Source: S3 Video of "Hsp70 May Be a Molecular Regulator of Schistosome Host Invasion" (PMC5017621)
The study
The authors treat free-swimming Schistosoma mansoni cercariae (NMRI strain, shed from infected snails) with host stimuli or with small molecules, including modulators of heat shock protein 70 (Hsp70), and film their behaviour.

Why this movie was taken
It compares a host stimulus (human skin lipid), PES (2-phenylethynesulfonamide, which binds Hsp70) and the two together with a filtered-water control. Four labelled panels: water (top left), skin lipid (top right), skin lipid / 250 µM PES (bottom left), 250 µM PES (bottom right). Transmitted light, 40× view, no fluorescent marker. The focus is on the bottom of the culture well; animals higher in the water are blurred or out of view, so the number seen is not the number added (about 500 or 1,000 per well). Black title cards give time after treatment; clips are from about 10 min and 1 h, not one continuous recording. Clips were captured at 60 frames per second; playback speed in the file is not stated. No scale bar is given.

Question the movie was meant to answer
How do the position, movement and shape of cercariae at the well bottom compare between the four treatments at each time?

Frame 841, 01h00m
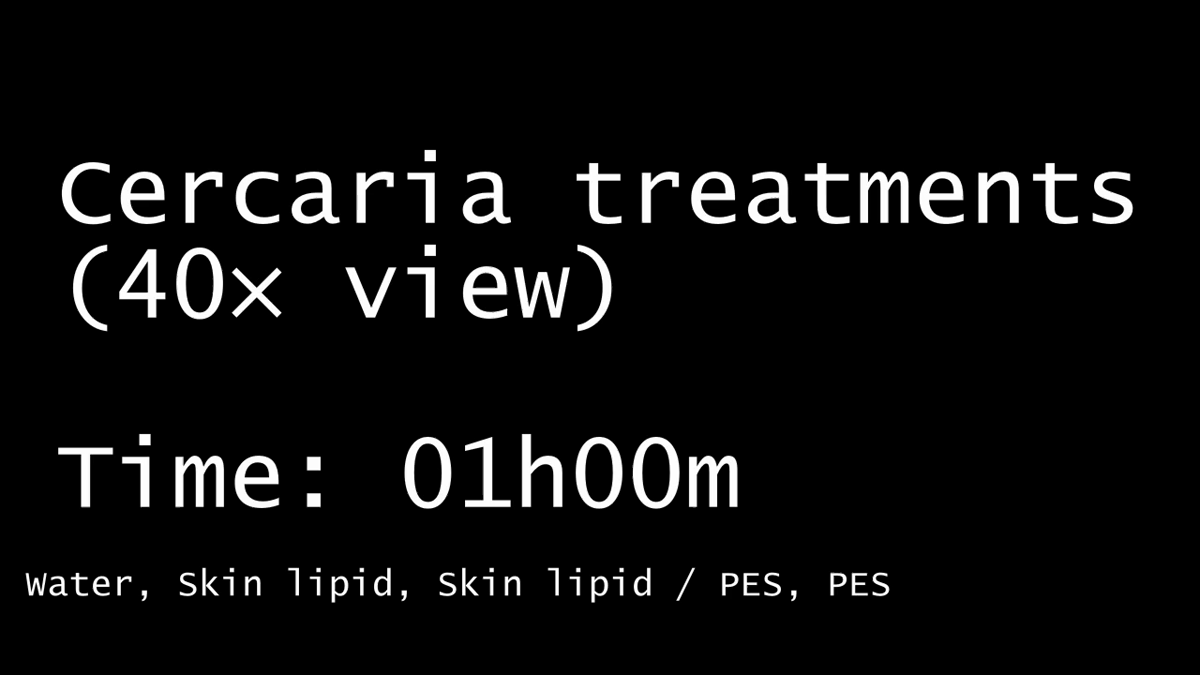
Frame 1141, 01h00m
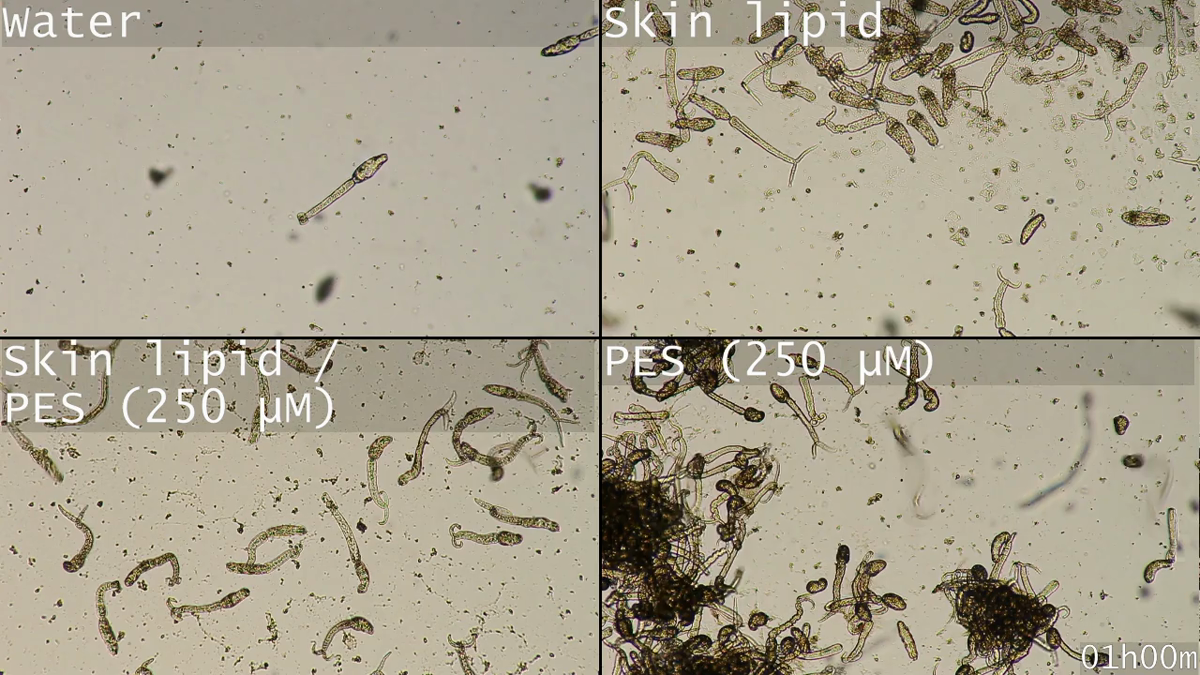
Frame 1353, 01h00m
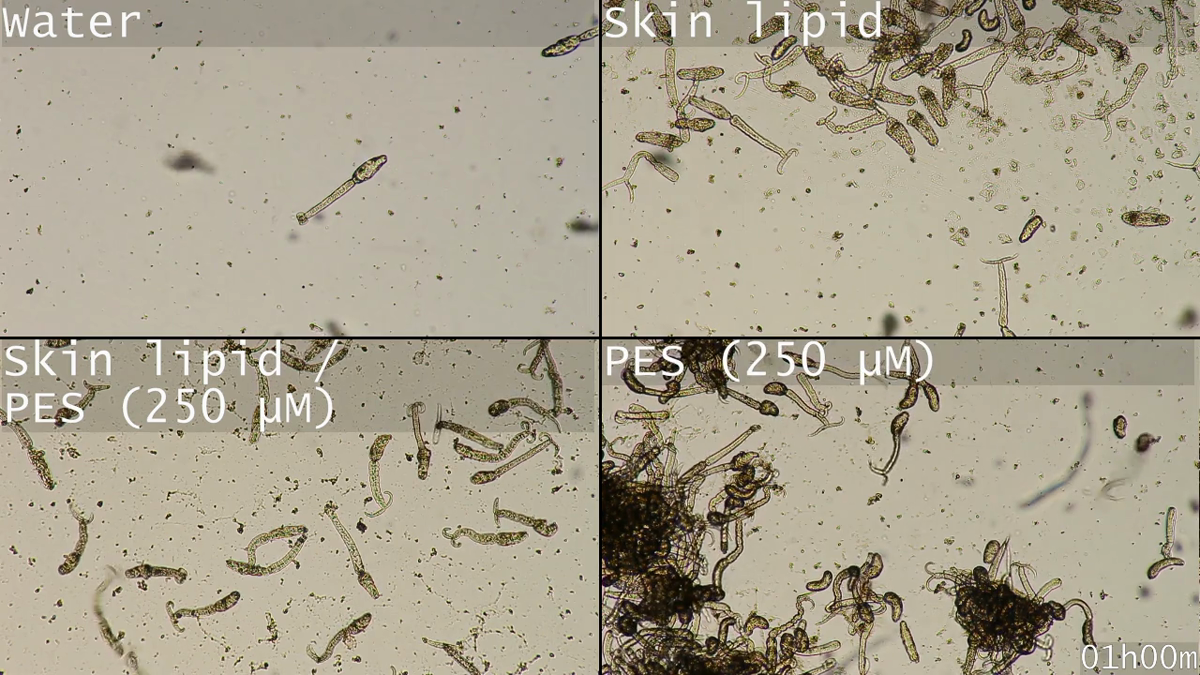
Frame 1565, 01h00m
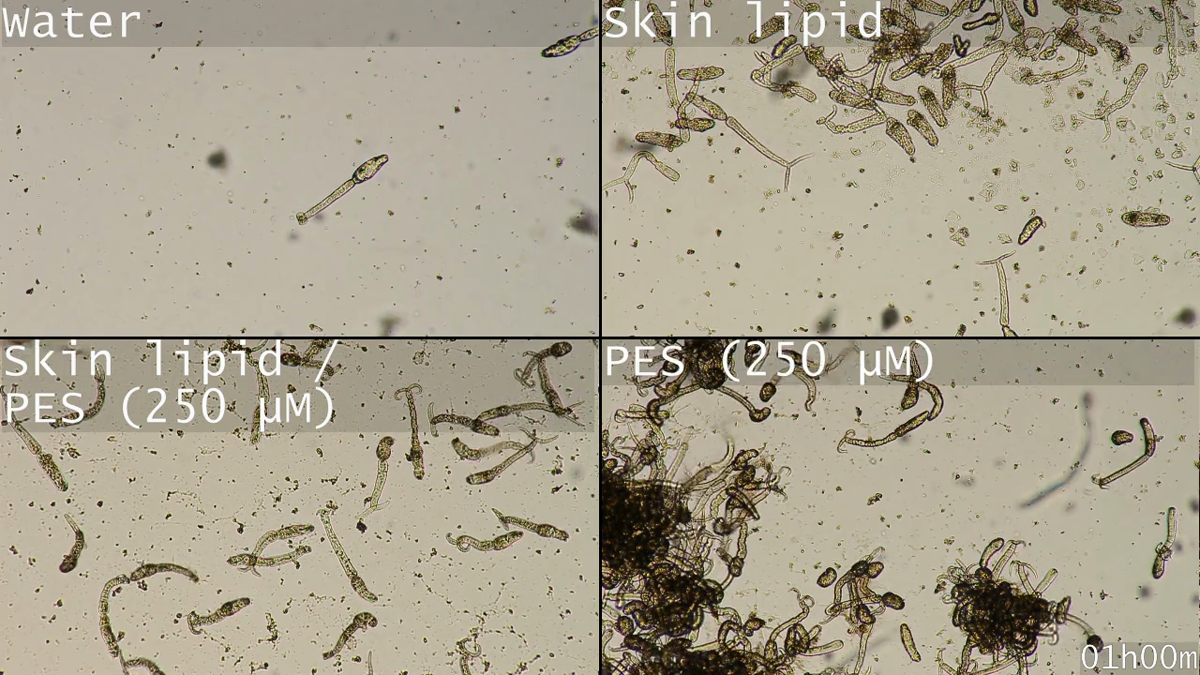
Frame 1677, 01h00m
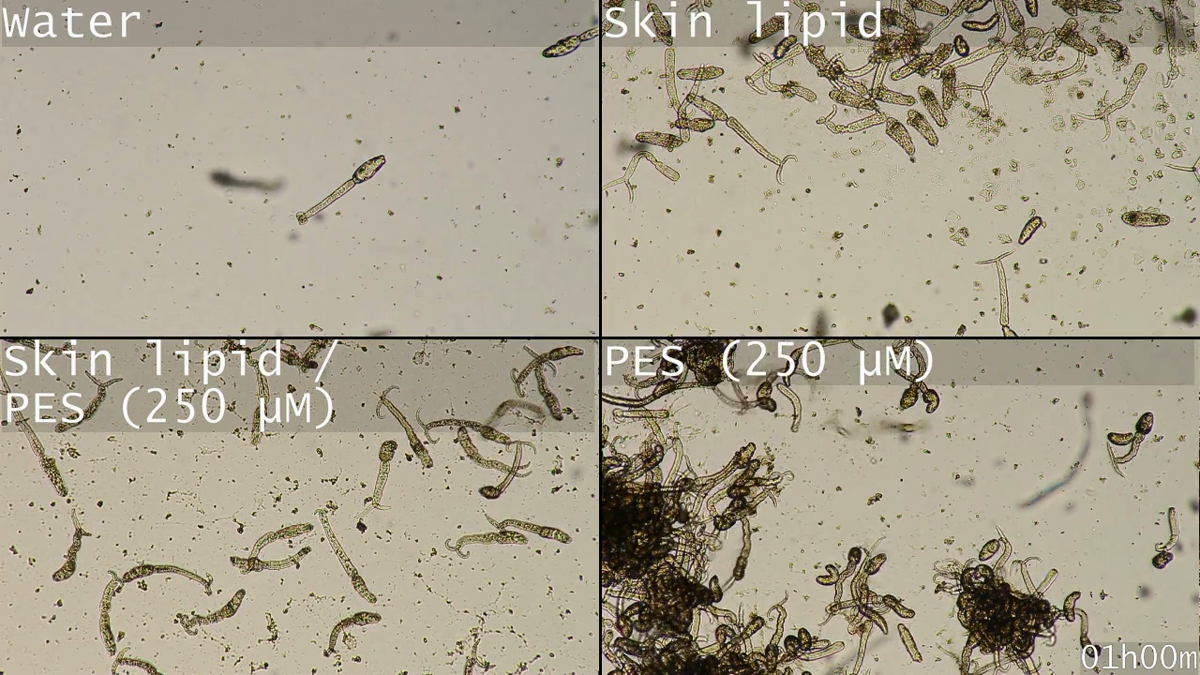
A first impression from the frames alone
Lipid and PES are each followed by tail loss, but larvae given both keep their tails and still move. Seen: tailless bodies and loose tails lie in the lipid-only and PES-only fields, while every larva seen whole in the combined field is tailed and many bend or reposition. Two agents that merely added together, or simple poisoning, would predict more shedding or stillness. Inference: PES may block a step between lipid sensing and shedding, lipid may quiet the PES response, or lipid particles may take up PES. A delay rather than a block is also possible.

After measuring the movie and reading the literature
Lipid plus PES: tails still on at 1 h
In one well, one hour after skin lipid and the drug PES were given together, all of the roughly 17 parasite larvae that could be judged still had tails and most were moving, whereas most larvae given lipid alone had shed theirs and larvae given PES alone were only beginning to.

The tests that would settle the cause could not be run: there is one combined well, one field, no later time and no measured lipid dose. What follows is a confirmed difference between fields.

A schistosome cercaria drops its tail as it becomes the skin-stage larva. Skin lipid starts this quickly; the authors report that PES, an Hsp70-binding drug, starts it more slowly. The first reader noticed that larvae given both kept their tails at 1 h.

The pixels support this. In the combined field 0 of about 17 judgeable larvae are tailless and no loose tail was seen; one doubtful oval was a moving, tailed larva. The lipid-only field has at least 12 clear tailless bodies and 6-7 loose tails. The PES-only field has 5 tailless bodies beside about 10-12 tailed larvae, plus clusters that cannot be scored. Combined larvae are alive: movement index 0.50, against 0.56 for PES and 0.11 for lipid.

The contrast with lipid is large, that with PES small. PES-only larvae in S9 are nearly all tailed at 30 min and mostly tailless at 2 h, and in S2 largely tailed at 1 h. Lipid-only larvae in S2 have mostly shed by 1 h. Calling this a cancellation of two shedding stimuli therefore overstates the PES side; the combined field resembles the slower PES schedule.

A delay by PES is my best reading (about 45%). Against it, the combined field lacks the clusters and first tailless bodies of the PES field. The main rival is uneven lipid and sampling (about 35%): the combined field borders a dense patch at 10 min but has even particles at 1 h, so shed larvae may be elsewhere. Against that rival, particles are at least as dense as in the lipid-only field, and isolated lipid-only larvae had shed. Crowding-dependent shedding and a true block are less likely; poisoning does not fit the movement.

The paper reports only that co-treated larvae all reached the bottom, 'similar to that of PES alone'. Fig 2 has no combined panel, and Fig 5 draws lipid and PES as releasing the same factor with no combined state. Such a model would not by itself predict slower shedding than with lipid alone. Eight searches found no report of PES with a host stimulus. What is left as new is tail retention in this one co-treated field. Its cause, and any role of Hsp70, is untested. Whole-well counts at 1, 2 and 3 h with measured lipid would separate delay, block and sampling.

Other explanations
1. Uneven lipid dose or field choice (about 35%). FOR: lipid is an unmeasured finger swipe. At 10 min the combined field borders a dense patch (thirds 14/15/59), at 1 h particles are even (45/52/49), so it is a different place or the lipid was disturbed. Shed larvae or clusters may lie out of view; S8 shows gathering around lipid. AGAINST: larger particles are as dense in the combined field at 1 h (10.3 per 1e4 px) as in lipid-only (9.0), small ones denser (57.1 against 21.9); but particles are not a lipid dose. Isolated lipid-only larvae are also tailless.
2. Crowding promotes shedding (about 10%). FOR: many tailless bodies lie in or beside heaps; the combined field is sparse. AGAINST: isolated tailless bodies in S2 and S3 lipid fields; S9 PES clusters at 30 min are still tailed.
3. True block or mutual antagonism (about 10%). FOR: 0 of about 17 shed. PES can modify protein cysteines, so off-target action is possible. AGAINST: PES alone is followed by shedding by 2 h. Lipid merely soaking up PES would not explain why lipid itself failed.
4. Poisoning: contradicted by movement. A mislabelled panel or time cannot be fully excluded; the combined clip does contain lipid debris.

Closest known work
Nearest: PMC5017621 (source, opened). Same: both agents make larvae settle and later shed; co-treated larvae settle; praziquantel separates settling from tail loss. Left as new: tail retention in the co-treated field while lipid alone has shed.
PMC7948744 (opened): PES reacts with Hsp70 cysteines and perhaps other thiols; no schistosomes.
PMC9495596 (opened by keyword, no match for tail-loss or lipid terms) and PMC13480631 (opened, keyword passages; attractants and traps): nothing on this.
PMC5071895 (abstract opening only, not opened): PKC/ERK in early somules.
Eight searches of open PMC found no PES-plus-host-stimulus study; older closed work was not reachable.

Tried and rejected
Hidden tailless larva in the combined field: it had a tail. Poisoning: larvae move. No lipid in the 1 h combined field: particles present. Fig 2 as a replicate: same fields. Fisher tests: computed, not relied on, because counts were rounded and fields are n = 1. First lipid count of loose tails corrected after point-labelling. Automatic segmentation omitted touching larvae and included debris, so it was used for movement only. Tail scoring at 10x not attempted.

